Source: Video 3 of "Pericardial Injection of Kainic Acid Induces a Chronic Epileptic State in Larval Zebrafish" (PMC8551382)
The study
The authors inject kainic acid, a glutamate receptor agonist used in rodent epilepsy research, into the pericardium of zebrafish larvae at 3 days post fertilization. They then examine behaviour, brain electrical activity, brain tissue and the response to anti-epileptic drugs.

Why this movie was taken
It is one of a set recording the free movement of single larvae injected with kainic acid or with vehicle. From the numbering, this one should be a kainic acid-injected larva; the file itself carries no label. The standard dose was 5 mg/kg, in nacre-background fish. One larva is in a round glass well (inner diameter 7 mm, depth 2 mm) filled with embryo medium, seen through a stereomicroscope in greyscale transmitted light, with no fluorescent marker. The methods give 20 s of filming, 100 ms exposure and a 200 ms interval; the file's playback speed relative to real time and the larva's age are not stated. No clock or scale bar is visible.

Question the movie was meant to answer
How does a kainic acid-injected larva move and hold its body when free in the well?

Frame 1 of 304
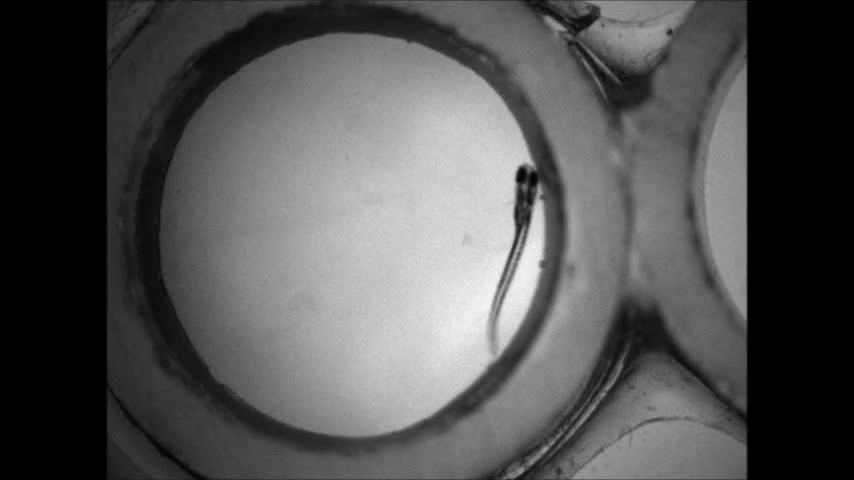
The system is a young zebrafish larva whose brain, hindbrain and spinal cord turn sensory input into short bouts of tail beating. In healthy larvae, glutamatergic hindbrain neurons start a bout, spinal excitatory interneurons drive the motor neurons, and glycinergic commissural neurons silence the opposite side, so a bend travels down alternating sides of the trunk. Vestibular circuits fed by the inner ear keep the back upward. Kainic acid opens AMPA- and kainate-type glutamate receptors and depolarizes neurons across such networks. From the pericardium it can enter the circulation and reach the brain, so the test is whether overexcitation, or the injury and exhaustion that may follow it, disturbs swimming and posture.

The larva now rests against, or is passing along, the well wall with its snout at the glass. It is probably back-up, since both heavily pigmented eyes lie side by side in view. Its trunk is lightly pigmented, as expected in nacre fish, which lack melanophores but keep eye pigment. The body is extended, with only a shallow bend through the trunk and tail, and the tail tip is faint, either thin and out of focus or moving. One frame cannot separate a quiet pause from a swimming stroke or a sustained muscle contraction, and nothing here yet shows a seizure.

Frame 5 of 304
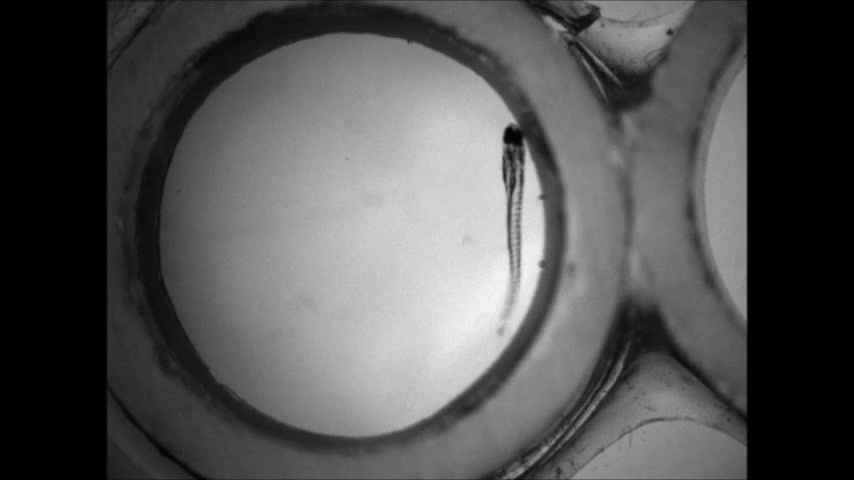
The larva makes a short forward movement, as a spinal swimming burst would produce. Between the first two separate exposures, about 0.2 s apart, it advances roughly a fifth of a body length along the glass, or about 4 mm/s. Its trunk straightens while its tail tip stays bent and faint, probably still beating or out of focus. This favours swimming over the quiet rest considered earlier.

The larva also seems to roll about its long axis: the eyes now nearly overlap, and the segmented muscle shows along one flank with the darker gut line along the other. Vestibular reflexes normally correct such tilt, so kainic acid may be disturbing balance circuits or left-right motor drive. Contact with the wall, or an uninflated swim bladder, could also tip it. One small advance is not a seizure; whether the larva rights itself will be more telling.

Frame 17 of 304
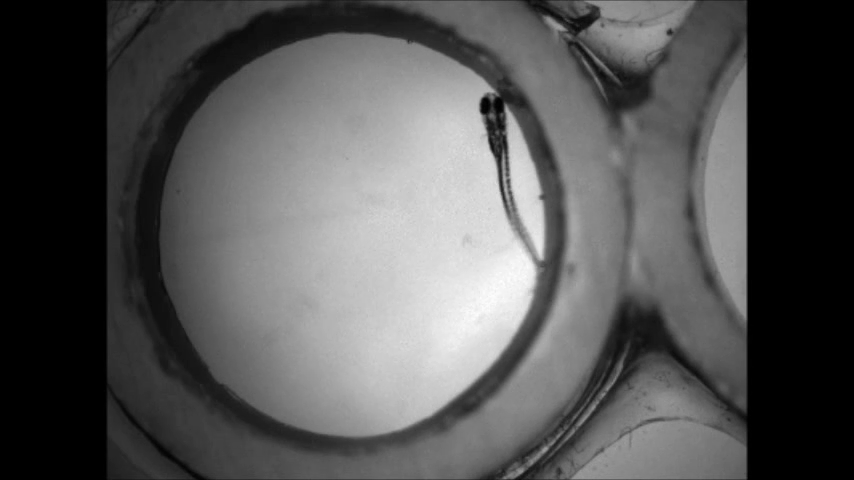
The larva is rolling back toward an upright posture while its spinal circuits keep bending the tail. The eyes, nearly overlapping before, separate within the first 0.2 s and then lie side by side, so the tilt is at least partly reversible. This suggests that some vestibular righting and left-right motor control remain, although contact with the glass could have helped turn the body. The trunk still looks uneven on its two sides, so righting may be incomplete.

The tail bends, straightens and bends again until its tip meets the glass. These changing bends argue against one sustained contraction. The body gains nearly a fifth of its length over about 0.8 s, in ever smaller steps, and the head turns slightly off the wall, so thrust is weak and fading. Healthy larval tail beats are too fast for this sampling, one exposure about every 0.2 s, to resolve, so rhythm and convulsions cannot be judged.

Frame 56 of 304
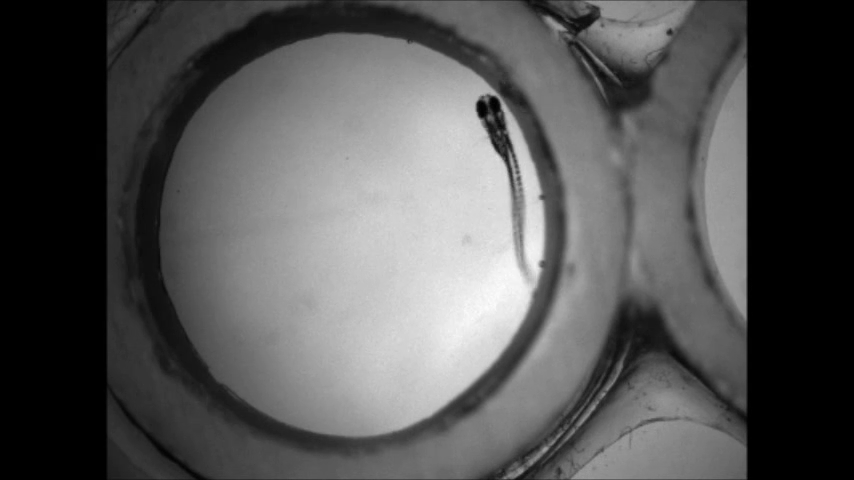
The larva keeps flexing its trunk and tail but goes nowhere, so motor output continues without becoming effective swimming. The tail bends in three short bouts, about a second apart, and in between it lies straight and sharp in two or more successive exposures. The head shifts by less than about a fiftieth of a body length until the last bout, when it turns slightly away from the wall and the body takes a shallow S. Blur within one exposure means fast movement, so motor drive is switching on and off, but three bouts are too few and too sparsely sampled to be called rhythmic or convulsive. Spinal networks can clearly still bend and relax the body; kainic acid may be making hindbrain or spinal drive poorly coordinated, but the nearby wall could also be blocking forward progress.

Righting remains incomplete: both eyes show side by side, drawing closer during a calmer phase and separating again at the end, while the trunk still shows segmented muscle on the edge nearest the wall and the dark gut line toward the well's centre. That persistent tilt suggests unstable balance control, though an uninflated swim bladder remains possible.

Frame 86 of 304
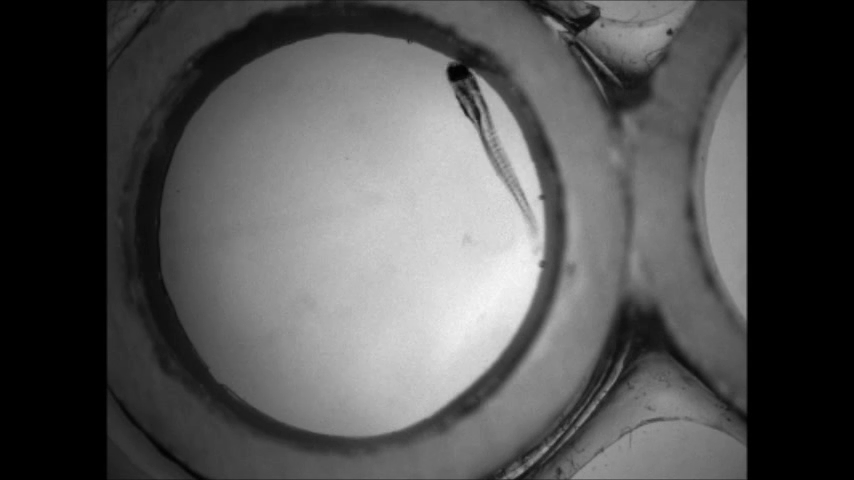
The larva tips onto its side and then lies still there, so its balance circuits do not hold it upright at rest. The eyes stay side by side while the tail flexes, then merge into one dark mass as the larva creeps about a tenth of a body length. The trunk broadens into a side view, with segmented muscle across it and the belly toward the well's centre. The larva then keeps this posture, straight and motionless, through three exposures, roughly half a second, before the tail smears again.

That renewed beating slides it about a sixth of a body length along the glass, still on its side. This weakens the idea that the wall alone blocked progress: spinal circuits can evidently still produce thrust. Kainic acid may be overexciting or exhausting the vestibular and hindbrain neurons that correct roll. However, healthy larvae begin to maintain a back-up posture only by about 5 days (PMC10006170), and no gas-filled swim bladder shows in this side view, so an untreated larva of this age might also tip over.

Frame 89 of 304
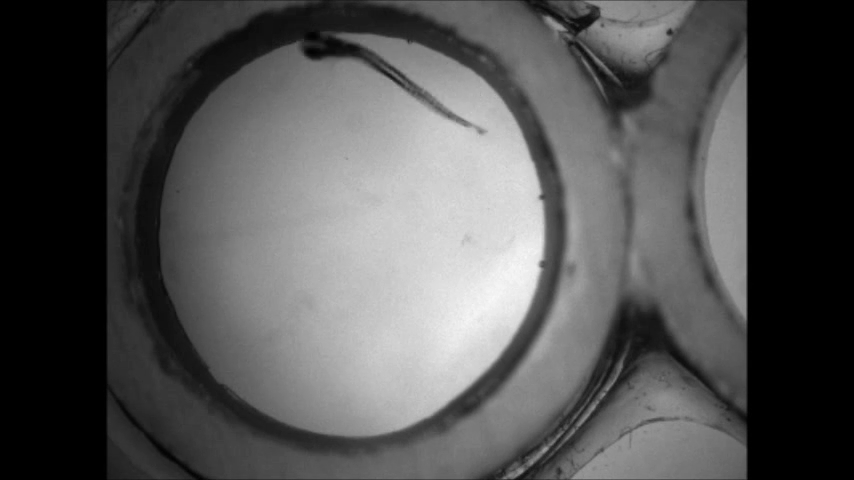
The larva's hindbrain and spinal cord now produce the strongest swim burst so far, and the larva largely rights itself. From its side-lying posture it moves nearly two-thirds of a body length within a single sampling step, about 11 mm/s, and veers roughly 40 degrees along the curving glass. That takes powerful left-right tail beating, too fast to resolve here, so the weak thrust seen before was not muscle failure. The wall may have steered the turn.

The merged eyes are separate again, side by side, and the trunk looks narrow, as from above. The side-lying is therefore reversible, and righting accompanies vigorous swimming. Other larval zebrafish also recover from a roll by swimming (PMC10006170), and those without an inflated swim bladder can tip over at rest. Kainic acid could still be causing the tilt or triggering the burst, but one directed dash is not evidence of a seizure.

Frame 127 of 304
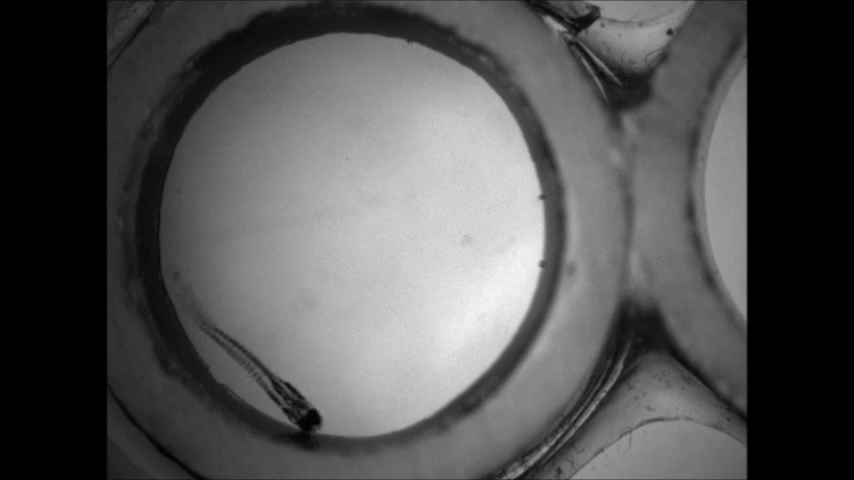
The larva's hindbrain and spinal cord keep restarting swimming, turning the single dash into a run along the wall. The larva covers about a body length, nearly stops with its tail straight, then moves on in smaller and later larger steps, for roughly two and a half body lengths in about 2.5 s if the file covers 20 s. The tail smears and forms an S during the later advance, as expected when alternating left-right contractions travel down the trunk. Such coordinated thrust argues against paralysis or sustained contraction.

Balance stays less secure. The eyes remain separate for most of the run, then overlap in the current frame as segmented muscle shows along the trunk, so the larva has probably tipped again, this time while still advancing.

Kainic acid may be prolonging locomotor drive. In zebrafish larvae given the convulsant PTZ, rapid circling is a recognized seizure stage, but this larva's course follows the round wall for less than a full lap, so ordinary wall-following explains it equally well.

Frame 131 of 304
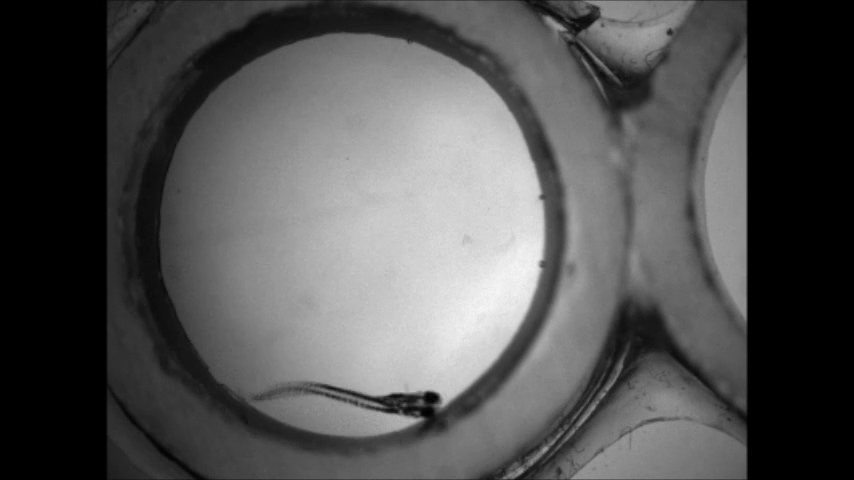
The larva rights itself for the third time, again during forward swimming, so vestibular and hindbrain circuits still correct roll but do not hold the correction. It advances about a third of a body length while tipped, the eyes fused into one mass and segmented muscle showing along the flank, with the tail end smeared by fast beating. Only in the last step, about as long, do the eyes separate side by side. The near-identical exposures between the two steps are probably repeated video frames, not a pause.

Being tipped therefore did not stop the spinal cord from generating thrust. The straight trunk followed by a rearward bend, the tail tip curving toward the glass, fits a wave of contraction passing down the body, not a whole-body spasm. The heading turns roughly 40 degrees with the curved wall, whose contact may also have helped the roll.

Repeated tipping and recovery probably reflect intermittently disturbed balance drive, by kainic acid or from a missing swim bladder, rather than lost righting reflexes.

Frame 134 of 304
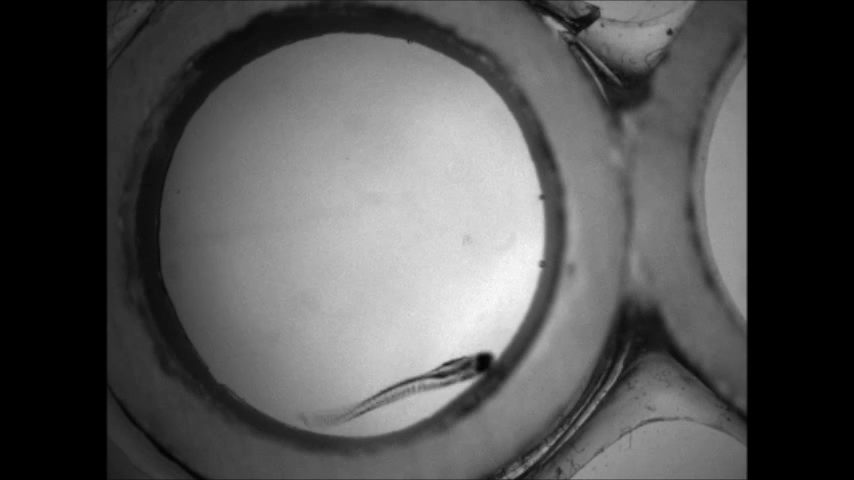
The larva loses its upright posture again within one sampling step, about 0.2 s if the file plays in real time, so its balance circuits did not hold the last correction. The two eyes merge into one mass, and segmented muscle comes into view along the flank nearest the glass, with the belly probably toward the well's centre, as in the earlier side-lying. I would therefore soften my reading of the last upright view: it may have been a moment in an ongoing roll rather than completed righting.

Spinal output continues meanwhile. The larva advances about a third of a body length, turns roughly 30 to 40 degrees along the curved wall and smears its tail tip, as fast beating would. Tipping during active propulsion suggests that a missing swim bladder is not the whole cause. Kainic acid may be disturbing vestibular or hindbrain control of left-right drive, but wall contact while turning could also roll the body. No convulsion is evident.

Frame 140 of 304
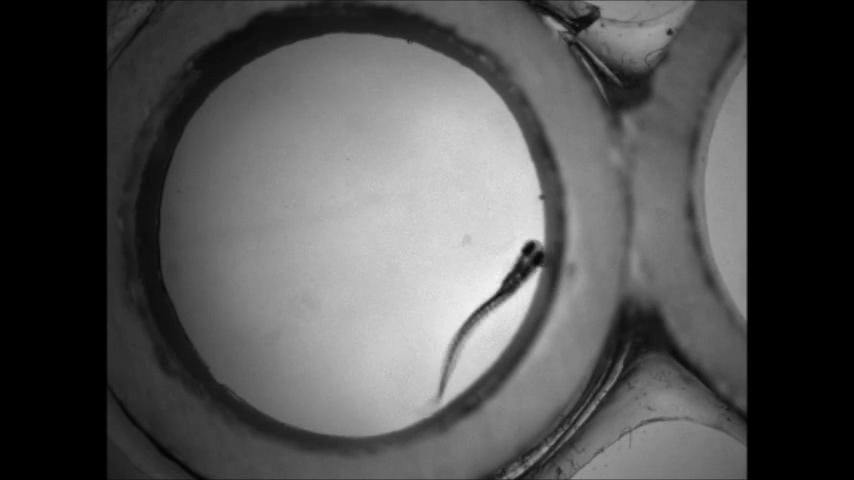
The larva returns toward a back-up or belly-up posture while its spinal cord keeps driving it forward. The roll is graded: the eyes start as one mass, are partly separated about 0.2 s later, and lie clearly side by side at the end, as the segmented flank gives way to a narrower trunk. Vestibular righting could produce this, but paired eyes alone do not separate back-up from belly-up. My earlier "righting" may therefore include corkscrew rolling, which disturbed vestibular or hindbrain drive could cause; side-to-side rocking is equally possible.

Propulsion is steadier than balance. The larva advances about a third of a body length in each of two successive steps, turning roughly 35 degrees along the wall. Its bend first lies near the tail, then a deeper S spans the trunk with a smeared tip, fitting strong alternating contractions. Kainic acid may be sustaining this drive, but wall-guided swimming fits too, and no convulsion is evident.

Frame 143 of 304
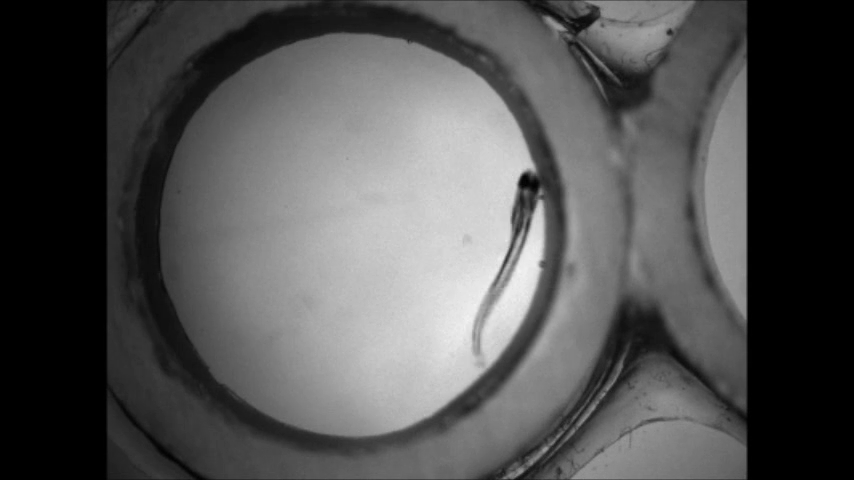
The larva's spinal cord keeps the swim going: in one new exposure, about 0.2 s after the last, it moves roughly a third of a body length along the glass and turns about 25 to 30 degrees with the curved wall. This step matches the previous two, so locomotor drive looks sustained and steady rather than convulsive. The deep S relaxes to a shallower one and the tail tip now hooks toward the wall, as expected when left-right contractions are caught at another phase. The doubled, faint outline of the rear tail probably records sideways beating within one exposure.

Balance is harder to read. The eyes crowd together again and two dark lines run along a paler trunk, suggesting a partial roll, but movement during exposure could produce both. Some roll reversals I counted during fast swimming may therefore be overstated. Kainic acid could be prolonging the swimming, but ordinary wall-following remains sufficient.

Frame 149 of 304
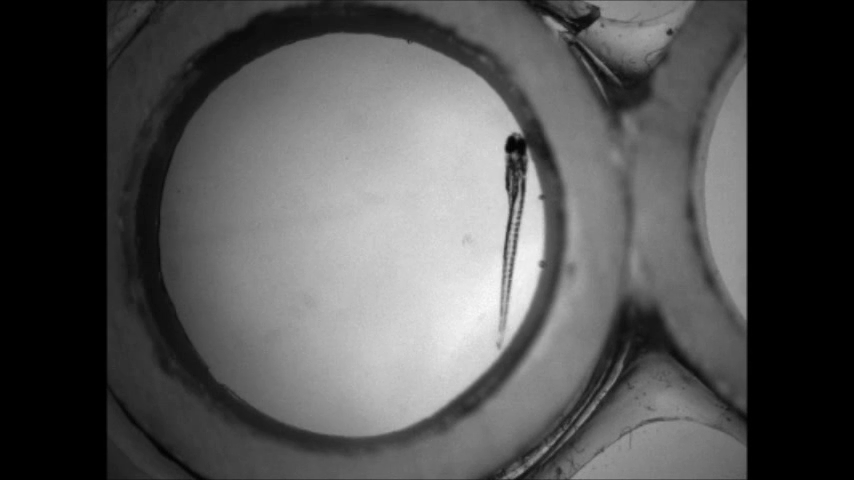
The larva's spinal cord lets up, and the swim fades into a stop. The larva gains only about a fifth of a body length in the first new exposure, against a third before, and by then the S-bend is already gone and the tail lies nearly straight. In the next exposure, about 0.2 s later, its head has not moved and the tail keeps that shape. The trunk and tail are sharp in both, with muscle segments distinct, so fast beating has largely ceased. Falling hindbrain excitation probably ended the burst. The snout is at the glass, so contact could also have braked it; in frog tadpoles, pressure on the head excites GABAergic hindbrain neurons that stop swimming (PMC8699619). Muscles that relax this readily argue against sustained contraction, and kainic acid has not locked locomotor drive on.

Little blur now makes posture easier to read. The eyes are side by side, but segmented muscle shows toward the wall and a dark, probably gut, line toward the well's centre. The partial roll is therefore real and outlasts the beating, leaving balance incompletely restored.

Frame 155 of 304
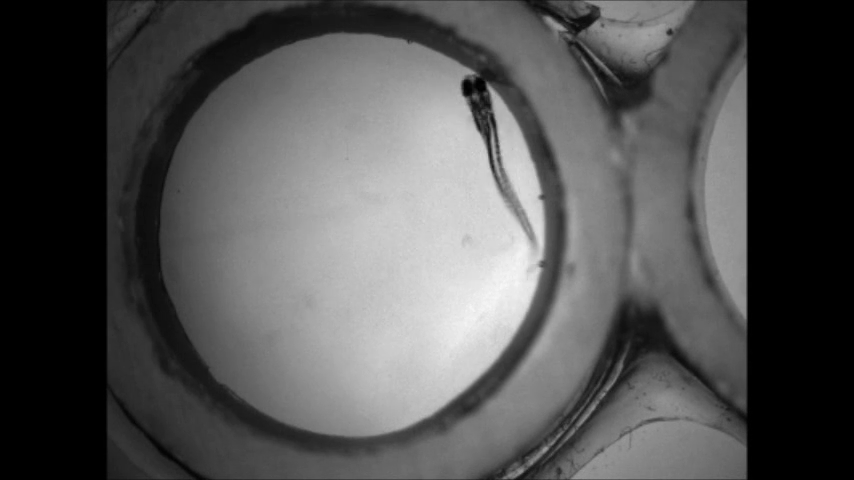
The larva's hindbrain and spinal cord restart the swim after only a brief lull. The stop lasts somewhere between 0.2 and 0.6 s before the larva advances about a fifth of a body length with its tail smeared by beating, then about an eighth more. It turns roughly 20 degrees with the curved wall. The last exposure shows an S-bend and a doubled tail tip, fitting alternating left-right contractions, but each step is shorter than the third of a body length seen at the swim's peak.

Restarting beside the glass weakens my idea that head contact ended the swim. Kainic acid could keep re-exciting locomotor neurons, but healthy larvae from about 4 days also swim in short beats with glides between them.

Balance wavers with movement again. The eyes merge during the first step, where blur may exaggerate a roll, then separate while muscle segments still show toward the wall, so the partial tilt persists.

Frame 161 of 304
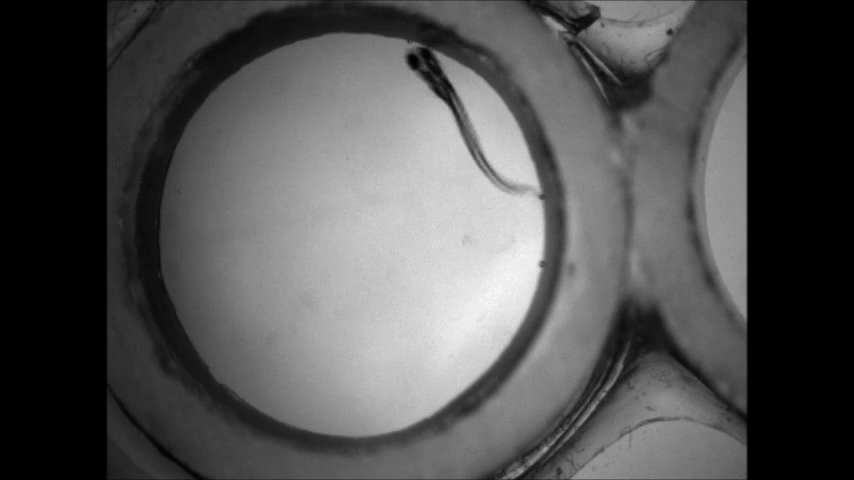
The larva's hindbrain and spinal cord keep the restarted swim going, but the drive is modest and its balance slips again. The larva advances nearly a quarter of a body length and then about an eighth, turning roughly 20 to 25 degrees with the wall, close to its previous two steps and below the third reached at the swim's peak. Its straight trunk with a bent tail end gives way to a deep S, the tip hooked toward the glass, as alternating left-right contractions caught at different phases would look. The deeper bend brings little extra ground, so tail thrust may be partly lost against the wall, though bend depth in one exposure is a poor guide to thrust.

The eyes merge, then partly separate. While they are merged, the dark, probably gut, edge again faces the well's centre. Tipping repeatedly to the same side favours rocking over the corkscrew rolling I raised earlier, probably from biased balance drive or wall contact. No convulsion is evident.

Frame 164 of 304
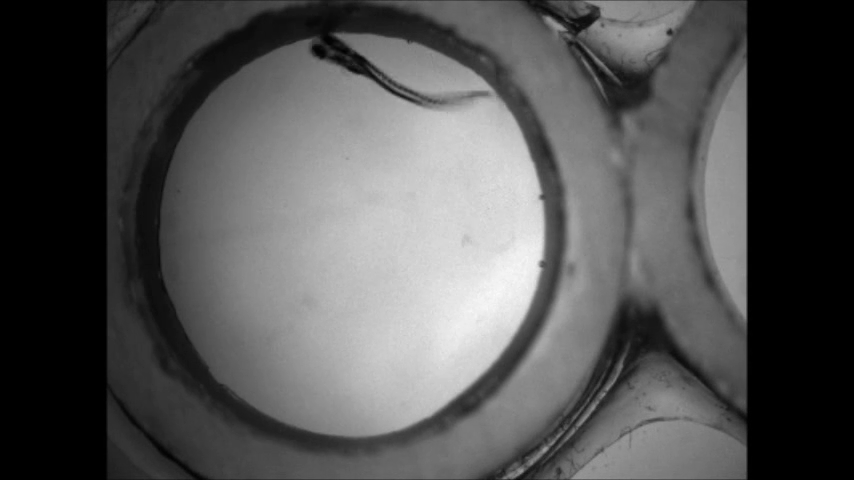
The larva's hindbrain and spinal cord push the restarted swim harder: one new exposure, about 0.2 s after the last, finds it almost half a body length farther along the glass. The 7 mm well puts this near 9 mm/s on average. That beats the third of a body length per step in the earlier steady run, but not the first dash, which covered nearly two-thirds. The deep S opens into a shallower curve with the rear tail smeared, as strong alternating left-right contractions would leave it. I would correct my suggestion that the deep bend was losing thrust against the wall; it came just before this large advance.

The eyes lie side by side while the trunk stays uneven, its heavier dark edge toward the well's centre, so a slight tilt probably persists. The roughly 30 degree turn follows the glass. Kainic acid could be making locomotor drive fluctuate, but a stronger beat in ordinary wall-following would look the same.

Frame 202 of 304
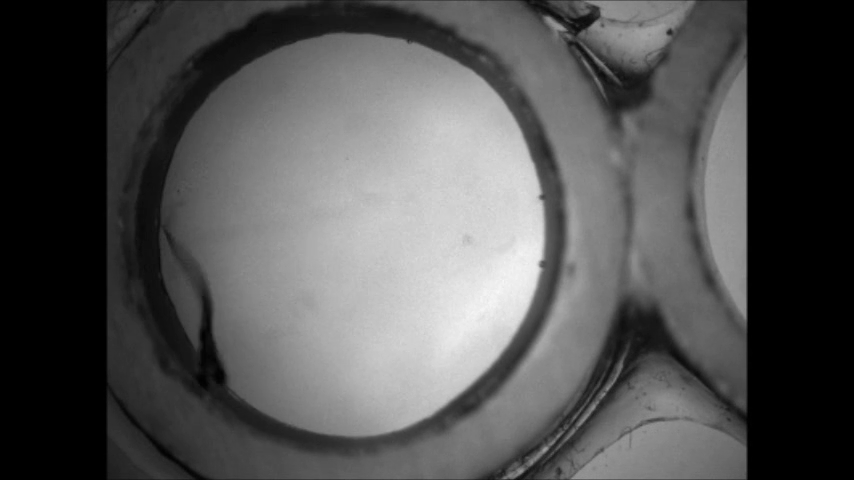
The larva's hindbrain and spinal cord switch off, restart weakly, then produce the largest advance so far. After about a quarter of a body length, the tail straightens and sharpens and the head stays put through four separate exposures, so this is a real rest of roughly 0.6 s. The tail then bends and smears for about a second while the head barely advances and swings slightly away from the glass. Finally, in about 0.4 s, the larva covers roughly one and two-thirds body lengths along the wall, averaging about 15 mm/s, and ends in an S-bend.

The first dash followed a still pause rather than a second of weak beating, so the two do not share one clear prelude. Locomotor drive may build before a burst, perhaps raised by kainic acid, or the larva may race off once its snout clears the wall. Stopping, relaxing and steering do not look like a tonic spasm.

Balance still fluctuates: the eyes overlap at rest, with the gut line toward the well's centre, separate as tail bending begins, and crowd again as segmented muscle broadens into view before the dash. Tilt at rest keeps a missing swim bladder plausible.

